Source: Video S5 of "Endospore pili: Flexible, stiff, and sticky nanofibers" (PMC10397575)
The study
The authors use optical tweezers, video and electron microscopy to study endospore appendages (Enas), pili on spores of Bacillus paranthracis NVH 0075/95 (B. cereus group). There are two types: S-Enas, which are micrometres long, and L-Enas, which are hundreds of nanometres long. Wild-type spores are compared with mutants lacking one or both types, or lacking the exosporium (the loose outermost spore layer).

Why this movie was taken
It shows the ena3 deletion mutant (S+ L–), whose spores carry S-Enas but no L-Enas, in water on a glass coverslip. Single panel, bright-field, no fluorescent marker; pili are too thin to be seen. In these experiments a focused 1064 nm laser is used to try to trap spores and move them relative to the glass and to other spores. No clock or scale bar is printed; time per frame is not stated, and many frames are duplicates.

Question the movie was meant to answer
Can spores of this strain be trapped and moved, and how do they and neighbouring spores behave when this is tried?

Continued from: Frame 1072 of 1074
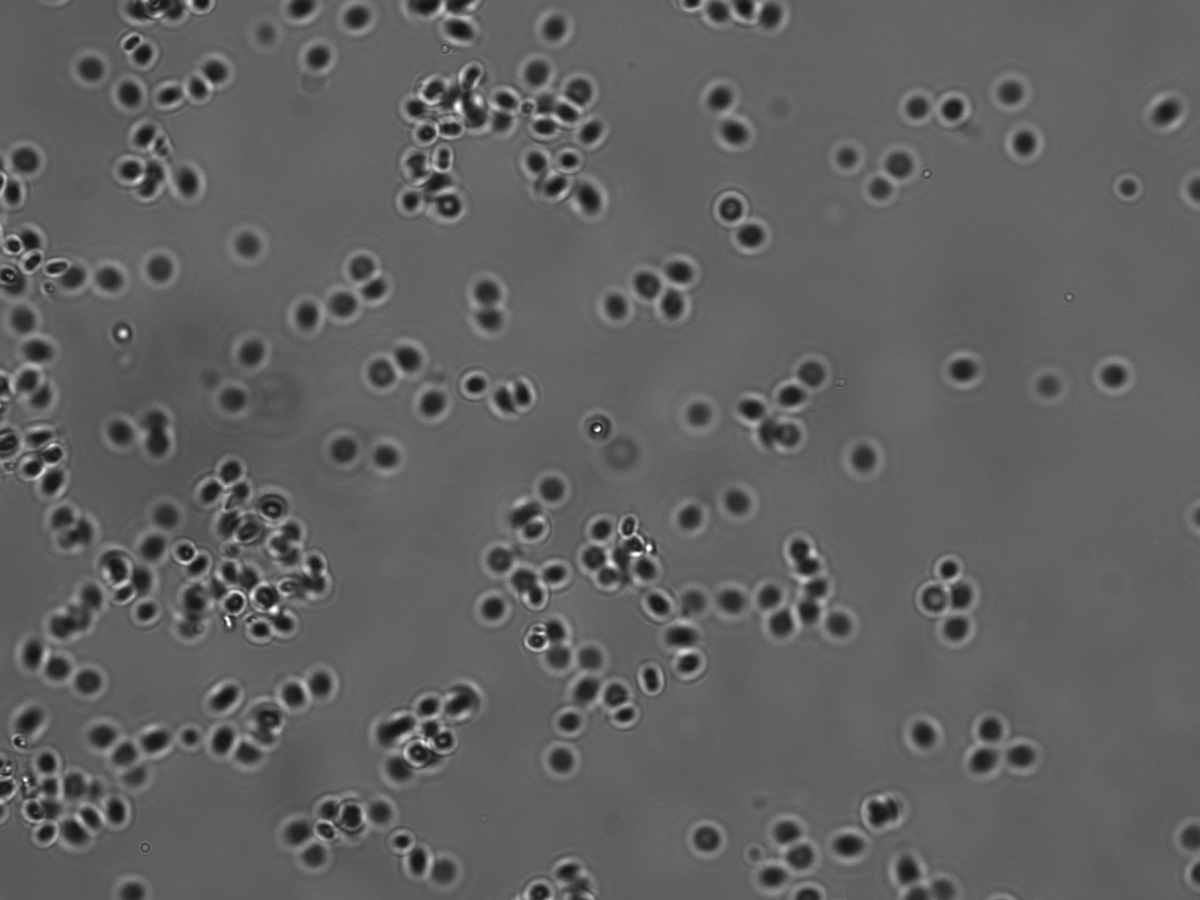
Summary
Dormant spores lacking L-Enas lie in clusters, chains and singles, most held to the glass or to each other. A fixed laser focus holds a small ringed body, most likely a spore seen end-on, while the glass is moved past it. No time scale is given, so times are frame numbers. The body is present from the start, is lost at 103-115 after meeting a cluster, and is replaced at about 117. Up to about 406 most other spores travel unchanged, and those at the focus tilt, shift, lift or, in a few clusters, string out. At 455-525 a larger held spore crosses about twenty spore diameters and returns, with a small partner beside it from 475. By 685 clusters are losing members. By 787 a spore taken from a row is held with another trailing. By 820 the row spore has slipped away and the trailing one has been drawn in and blurred, but one body stays trapped. Through 850 the field is passive. By 919 another cluster is stripped. By about 1005 spores form a line between an anchored pair and the trap, which then breaks. At 1072 a held spore, perhaps stacked with another, and a blurred partner stay put as the glass moves. S-Enas could be the slack tethers, but exosporium adhesion could act similarly.

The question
Yes for some spores: they can be trapped and moved relative to the glass and to other spores, over tens of spore diameters (1-101, 455-525, 821-999). A companion movie of trapped spores shows a similar bright-centred ring at the same point. The identity of the narrower ring before about 410 is less certain. Extra spores are held only briefly. Most spores are not moved: after registering frames 541 and 1055, twelve of sixteen isolated spores were still within about half a diameter. That attachment need not come from S-Enas, since other work found wild-type and Ena-less spores adhere to glass equally well (PMC12628813). Neighbours respond unevenly. Some trail, line up toward the trap or are drawn in (117-131, 475-525, 731-820, 929-1005), while others stay put (820, 850). This suggests loose, breakable links, not rigid clumps, and fits other work in which S-Enas act over longer range than L-Enas (PMC12628813). The movie cannot show that S-Enas form the links, because the pili are invisible and no strain comparison is included.

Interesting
1. Partners that follow: from 475 to 525 a small body stays about one spore diameter from the held spore and swings round as travel reverses, and by 820 a spore two to three lengths away moves into the focus. A slack tether could do both, but the trap's outskirts, diffusion or laser-driven flow are possible. Confidence is moderate. Repeat with spores lacking all Enas, and release the laser while a partner is trailing.

2. Uneven attachment: within one strain, some spores leave alone (586), a single one is pulled off the glass in passing (about 1003), and many stay anchored. Pilus number or exosporium integrity might vary between spores. I am confident of the variation, not its cause. Measure detachment force per spore, then image the same spores by electron microscopy, including exosporium mutants.

3. A leash that does not recoil: after the line breaks at about 1005, the three spores drawn out of the cluster stay where they were left instead of springing back. The links may be flexible but slack, or the spores may have stuck to the glass again. Confidence is low to moderate. Stretch such chains stepwise above the glass and watch whether they retract after release.

